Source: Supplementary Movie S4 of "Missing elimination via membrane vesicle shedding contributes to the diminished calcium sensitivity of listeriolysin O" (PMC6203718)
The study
The authors expose primary mixed mouse glial cultures (astrocytes and microglia from newborn C57BL/6 cortex) to one of two cholesterol-dependent, pore-forming bacterial toxins, listeriolysin O (LLO, from Listeria monocytogenes) or pneumolysin (PLY, from Streptococcus pneumoniae), at equal hemolytic activity. They test how extracellular calcium affects cell lysis, the behaviour of the cell membrane and the amount of toxin on it.

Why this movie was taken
It is one of four matching movies (each toxin, with 2 mM calcium or calcium-free). This one is LLO, 2 HU/ml, in calcium-free buffer. Living cells are stained with CellMask Deep Red, a membrane dye, shown in greyscale (brighter means more dye). The view is a single-panel side view (z-plane reconstruction) from a high-speed laser scanning confocal, 63x oil objective. About 20 frames; no clock or scale bar is visible in the frames seen. Frame interval and exact moment of toxin addition are not stated; the related figure shows 0 and 5 min after toxin. The analysed fields in the paper are 60 × 10 µm; whether this applies to the whole frame is unsure.

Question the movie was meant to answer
How do the membranes of glial cells behave over time when exposed to LLO without extracellular calcium, and is any membrane material released from them?

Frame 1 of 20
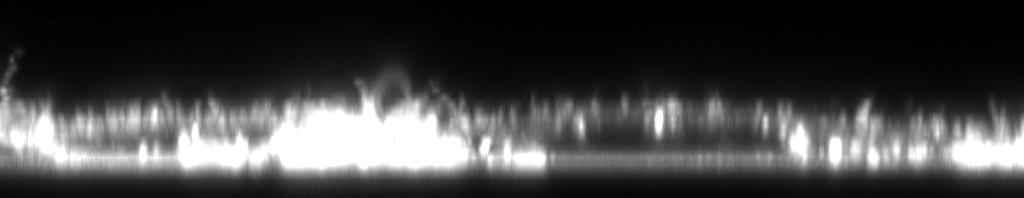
Seen edge-on, this is a thin sheet of mouse astrocytes and microglia attached to the substrate, with CellMask marking their membranes. Flat cells, probably astrocytes, show a smooth, continuous basal membrane and a ragged upper one, likely carrying ruffles and short protrusions (axial blur stretches these vertically). The dark gap between them is dye-poor cell interior, perhaps around a nucleus. One thick mound is saturated with dye; it could be a microglial cell, overlapping cells or a damaged cell that has let dye reach its internal membranes.

LLO is known to bind membrane cholesterol, assemble into rings and open large pores. Calcium entering through such pores normally alerts the cell to the wound and drives repair, including annexin-mediated sealing, lysosome exocytosis and ESCRT-dependent shedding of damaged membrane. Calcium-free buffer removes that inward signal, so the movie asks how the membranes behave, and whether they release material, without it.

For now the layer is still attached and the fluid above is almost free of labelled membrane. It is not entirely smooth: a faint, thin-walled dome resembling a bleb rises from the mound, and a beaded strand projects from a cell at the edge of the field. Because the time of toxin addition is unknown, these could be early LLO effects or pre-existing features.

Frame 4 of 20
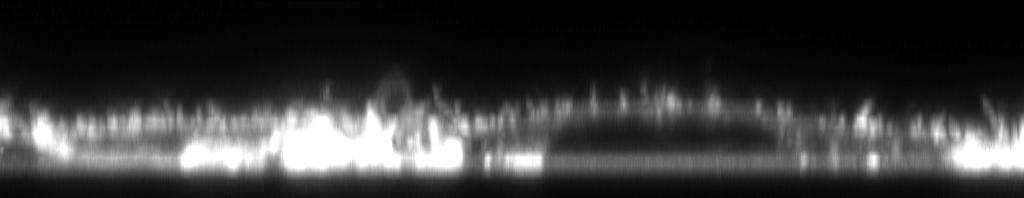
The flat cell beside the mound is swelling. Its upper membrane rises into a smoother arch, making the cell about an eighth taller, over a clearer dye-poor interior roughly half again as deep, while the base stays attached. Water following ions through LLO pores could do this, and a swelling or rounding nucleus might contribute, though a small axial shift could exaggerate it. At the far edge a second dye-poor space is already visible from frame 2 beneath a dense membrane patch, so more than one cell is probably changing.

Bright bodies inside and beside the central cell fade stepwise, most strongly at first, and some nearly vanish. They are probably dye-loaded endocytic vesicles. Because a basal spot nearby stays bright, uniform bleaching alone cannot explain the loss; the vesicles may have moved out of the section, ruptured or lost dye. The mound also loses saturation, exposing separate membrane folds and gaps, which fits bleaching, dye loss or thinning.

The beaded strand is gone by frame 2, either retracted, detached or out of plane. The bleb-like dome persists, without visibly pinching off. In frame 3 only, one small labelled body sits just off the dense cell at the opposite edge, perhaps a vesicle, but its release is not seen. The fluid holds no cloud of shed membrane.

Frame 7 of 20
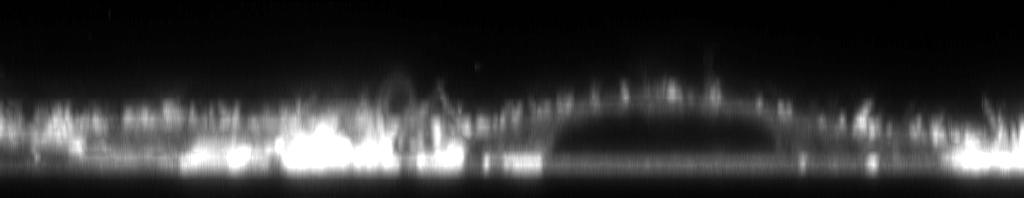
The flat cell keeps swelling gradually. Its dye-poor interior deepens and its roof lifts a little further at each step, while the base and its bright spots stay put. The protrusions on the roof keep almost the same places, so the surface seems to be carried up passively, not remodelled. The interior is a smooth lens separated from the roof by a greyer layer, so it may be a nucleus swelling along with the cytoplasm as ions and water enter through LLO pores.

At the far edge, next to the neighbouring flat cell, a dense membrane patch loosens into dimmer strands and shifts toward the mound, with a dye-poor space below it. A swelling cell could be displacing a fold or cell-cell overlap.

Small labelled particles now appear in the fluid: a pair above the swelling cell, then a fainter one above the layer, each seen once. They are probably drifting vesicles or fragments, but no cell is seen releasing them. The bleb-like dome remains attached, although fainter.

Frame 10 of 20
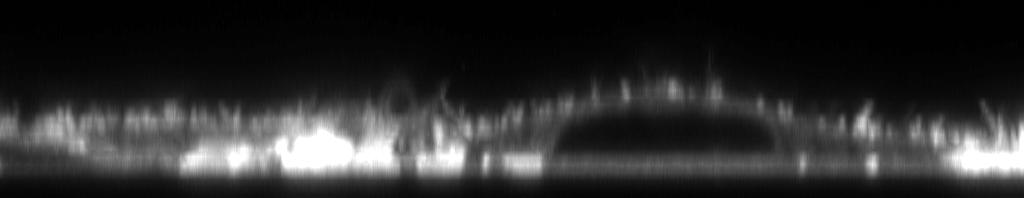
The central cell is still swelling, but more slowly. Its roof lifts again and the dye-poor lens deepens, adding roughly 4-5% to the cell's height since frame 7, less than half the gain of the preceding three frames, with the same protrusions in place. Perhaps water entry is nearing balance, or the stretched membrane and cortex now resist it.

The far-edge cell changes alongside it. The dye-poor space that has lain beneath its membrane patch since the start of the movie extends inward and becomes a smooth-topped wedge, deepest toward the field edge, while the membrane above loosens and dims, and a small labelled body inside disappears after frame 8. This supports the earlier idea of a swelling cell displacing that material. The compartment is probably watery cytoplasm or a nucleus expanding as LLO pores admit ions and water, although a nucleus drifting into the section would look similar.

A few faint labelled blobs appear just above the far-edge cell in frame 9 and are gone in the next. They could be shed vesicles or passing debris, as no pinching-off is seen. The mound and the attached bleb-like dome keep fading, consistent with bleaching or dye loss, without visible bulk release.

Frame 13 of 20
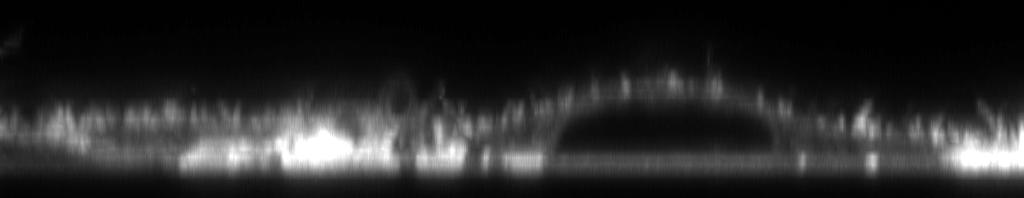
The central cell goes on swelling at about the same slow pace: its roof lifts and its dye-poor lens deepens a little more, adding another 4% or so to its height, with the same protrusions, including the tall thin one. Its surface is carried up, neither collapsing nor being rebuilt. The dye-poor wedge in the far-edge cell has almost stopped growing, so the cells are not all at the same stage, and every cell in the section stays attached. Slowing influx, resisted by tension or approaching solute balance, would explain this, but CellMask cannot show whether the LLO pores remain open.

The mound keeps losing signal at every step. Its saturated core shrinks and the membrane beside it drops below saturation, while their positions hold. The central cell's roof and base and the flat cell beyond it each lose about a tenth of their signal over these frames. Because cells dim at such similar rates, bleaching probably explains much of this, rather than membrane leaving the mound.

In frame 13 an irregular labelled fragment appears in the fluid high above the far-edge cell. It is probably shed membrane or drifting debris, but its source is unseen. The bleb-like dome remains attached, so isolated pieces pass without visible bulk shedding.

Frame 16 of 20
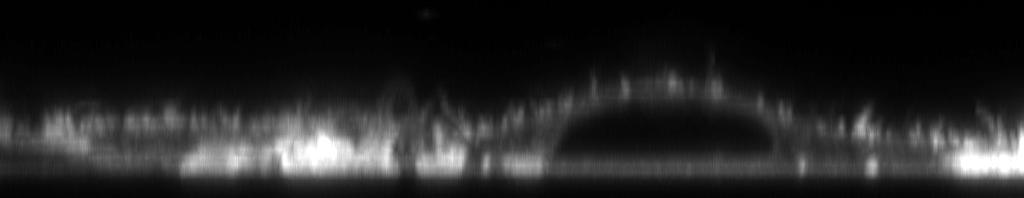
The glial layer is close to a plateau: the cells stay spread and attached, the far-edge compartment does not grow, and the central cell rises only another 2% or so, too little to separate firmly from axial flicker. The central cell keeps its arched roof and the same protrusions, and only the tall thin one wavers slightly, as a passive filament in moving fluid might. If LLO pores remain open, water entry is probably almost balanced by this stage. Nothing here shows collapse or active membrane remodelling.

The mound's saturated core keeps shrinking and breaks into smaller patches, while its outline and neighbouring folds stay in place. That again fits bleaching or dye loss better than membrane departing.

The fluid carries a little more labelled debris. The large fragment is gone by frame 14, when one speck lies above the far-edge cell at the field edge; several small specks appear in frame 15 above the far-edge cell and mound, and only faint ones remain in frame 16. These could be vesicles shed by LLO-damaged cells, including cells outside this section, but no speck is seen detaching. The bleb-like dome is now barely visible and has not pinched off.

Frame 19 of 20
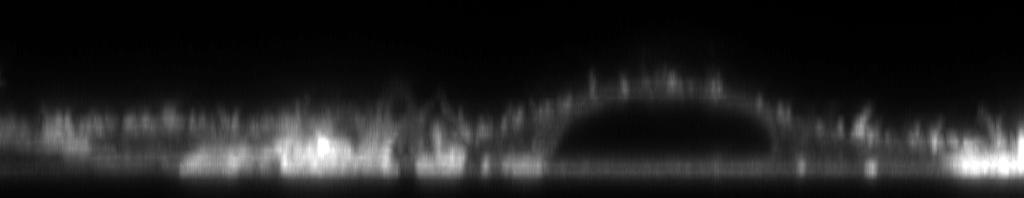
The glial layer stays close to its plateau. The whole layer sits slightly lower from frame 17, most in frame 18, and only partly recovers, which is probably focus drift; the central cell's roof holds its height as its neighbours sink, so this cell may still be creeping taller. Its lens-shaped interior persists, the far-edge compartment does not grow, and the cells remain attached. In this section, cells exposed to LLO without calcium have therefore swollen, fastest in the early frames and ever more slowly since, without collapse or a surge of membrane shedding.

The one clear surface change is the tall thin protrusion on the central cell's roof: it dims and shifts slightly in frame 17 and is almost gone by frame 19. It may have bent out of the section, retracted, broken off or faded, while the shorter protrusions beside it persist.

A few labelled specks cross the fluid in frame 18, and only a faint one at the field edge remains in frame 19. They could be shed vesicles, but none is seen detaching. The mound's saturated core contracts to one compact patch within unchanged surroundings, again consistent with bleaching or dye loss.

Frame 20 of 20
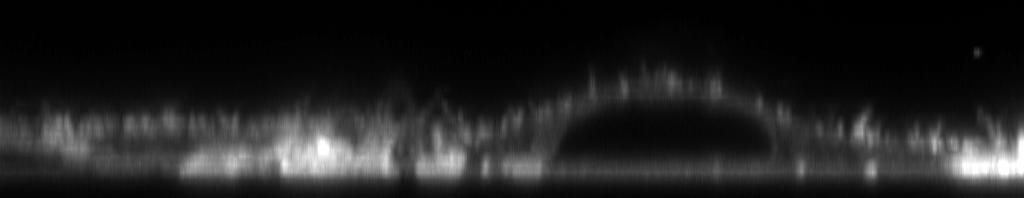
The glial layer ends the movie almost level. The central cell keeps its arched roof, lens-shaped interior and short protrusions, the far-edge compartment is unchanged, and the dense cell at the opposite edge keeps its slanting surface projections. This near-stability suggests that any remaining LLO-driven water entry is close to balanced, though CellMask cannot show whether pores are open or the membrane is permeable.

One new compact labelled particle sits in the fluid well above that dense edge cell. It could be a shed vesicle or drifting debris, but no cell is seen releasing it.

Across the sequence, the central cell grew about half again as tall and its dye-poor lens about two and a half times as deep, quickly to frame 7, slowly to frame 13 and barely afterwards, while never more than a few particles passed overhead in any frame. The study's three matching movies, covering the other toxin and calcium combinations, all show more labelled particles, at their peaks about 15 to 40 in a frame. Release is therefore sparsest here, as expected if calcium entry drives shedding-based repair. But because one of those richer movies is also calcium-free, with pneumolysin, lack of calcium alone cannot explain it, and one field per condition is weak evidence.

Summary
LLO binds membrane cholesterol and opens large pores. Ions and water can then enter the cell, but in calcium-free buffer the calcium influx that normally triggers membrane repair and shedding should be missing. The frame interval is unstated, so times are frame numbers.

At frame 1 the glia form a thin attached layer, with CellMask-rich membranes and a saturated mound. The central flat cell arches upward over a deepening, dye-poor lens, probably its nucleus, while its base stays attached. It rises fastest to frame 7, at less than half that pace to frame 13, and barely after that, ending about half again as tall with a lens about two and a half times as deep. Bright bodies near it fade mostly by frame 4. A far-edge cell shows a similar compartment from frame 2, which widens inward to about frame 10 and then stops. Water entry is probably approaching balance, or is resisted by membrane and cortex. The mound dims throughout, its bleb-like dome fades without visibly pinching off, and a few labelled particles pass through the fluid. No cell visibly collapses or detaches.

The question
The movie answers this partly. Without extracellular calcium, the membranes of these LLO-exposed glia lift early, slow, and end nearly stable, with most short surface protrusions kept to frame 20. Labelled material does appear: a small body beside the dense edge cell in frame 3, a pair of particles in frame 6, specks in frames 7, 9, 14–16, 18 and 19, a fragment in frame 13 and a compact particle in frame 20. That is at most a few per frame, and no particle is seen leaving a cell, so drifting debris or cells outside the section could supply them. The three matching movies (the other toxin and calcium combinations) all show more particles, at their peaks about 15 to 40 per frame, so release is sparsest here. Since these include the calcium-free pneumolysin movie, the toxin as well as calcium may matter. One field per condition cannot settle it, and nothing here proves that LLO caused the swelling; that needs repeats and a toxin-free control.

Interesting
1. The dye-poor lens enlarges beneath a separate greyer layer, growing taller without widening. A nucleus may be swelling along with the cell, or a flattened nucleus may be rounding up as the cortex stops pressing on it; one section cannot give volume. Either could disturb chromatin or nuclear transport. Sure of the deepening, less sure that it is nuclear. Test with full volumes, a DNA dye, a nuclear-envelope marker and osmotic protectants such as dextrans.

2. Dye loss is uneven early and more even later. By frame 7 the flat cell beyond the central one has lost over a third of its signal, but the central cell's roof and base less than a fifth; from frame 7 to 20 these regions all lose about a third, while the flat cell on the far side of the mound loses nearly half. Late dimming mostly fits bleaching; the early difference suggests unequal loss of dye or membrane, perhaps through different LLO binding. The mound loses nearly all its saturated area and the dense edge cell about two-thirds, but clipping hides how bright each began. Low confidence in the cause. Test with unsaturated imaging, labelled LLO, a toxin-free bleaching control and astrocyte and microglia markers.

3. The central roof rises with most protrusions in place. Swelling may draw on membrane folds or reserves elsewhere, leaving actin-supported protrusions intact. The persistence is clear; the mechanism is a guess. Test with live actin labelling, membrane-tension probes and actin inhibitors.

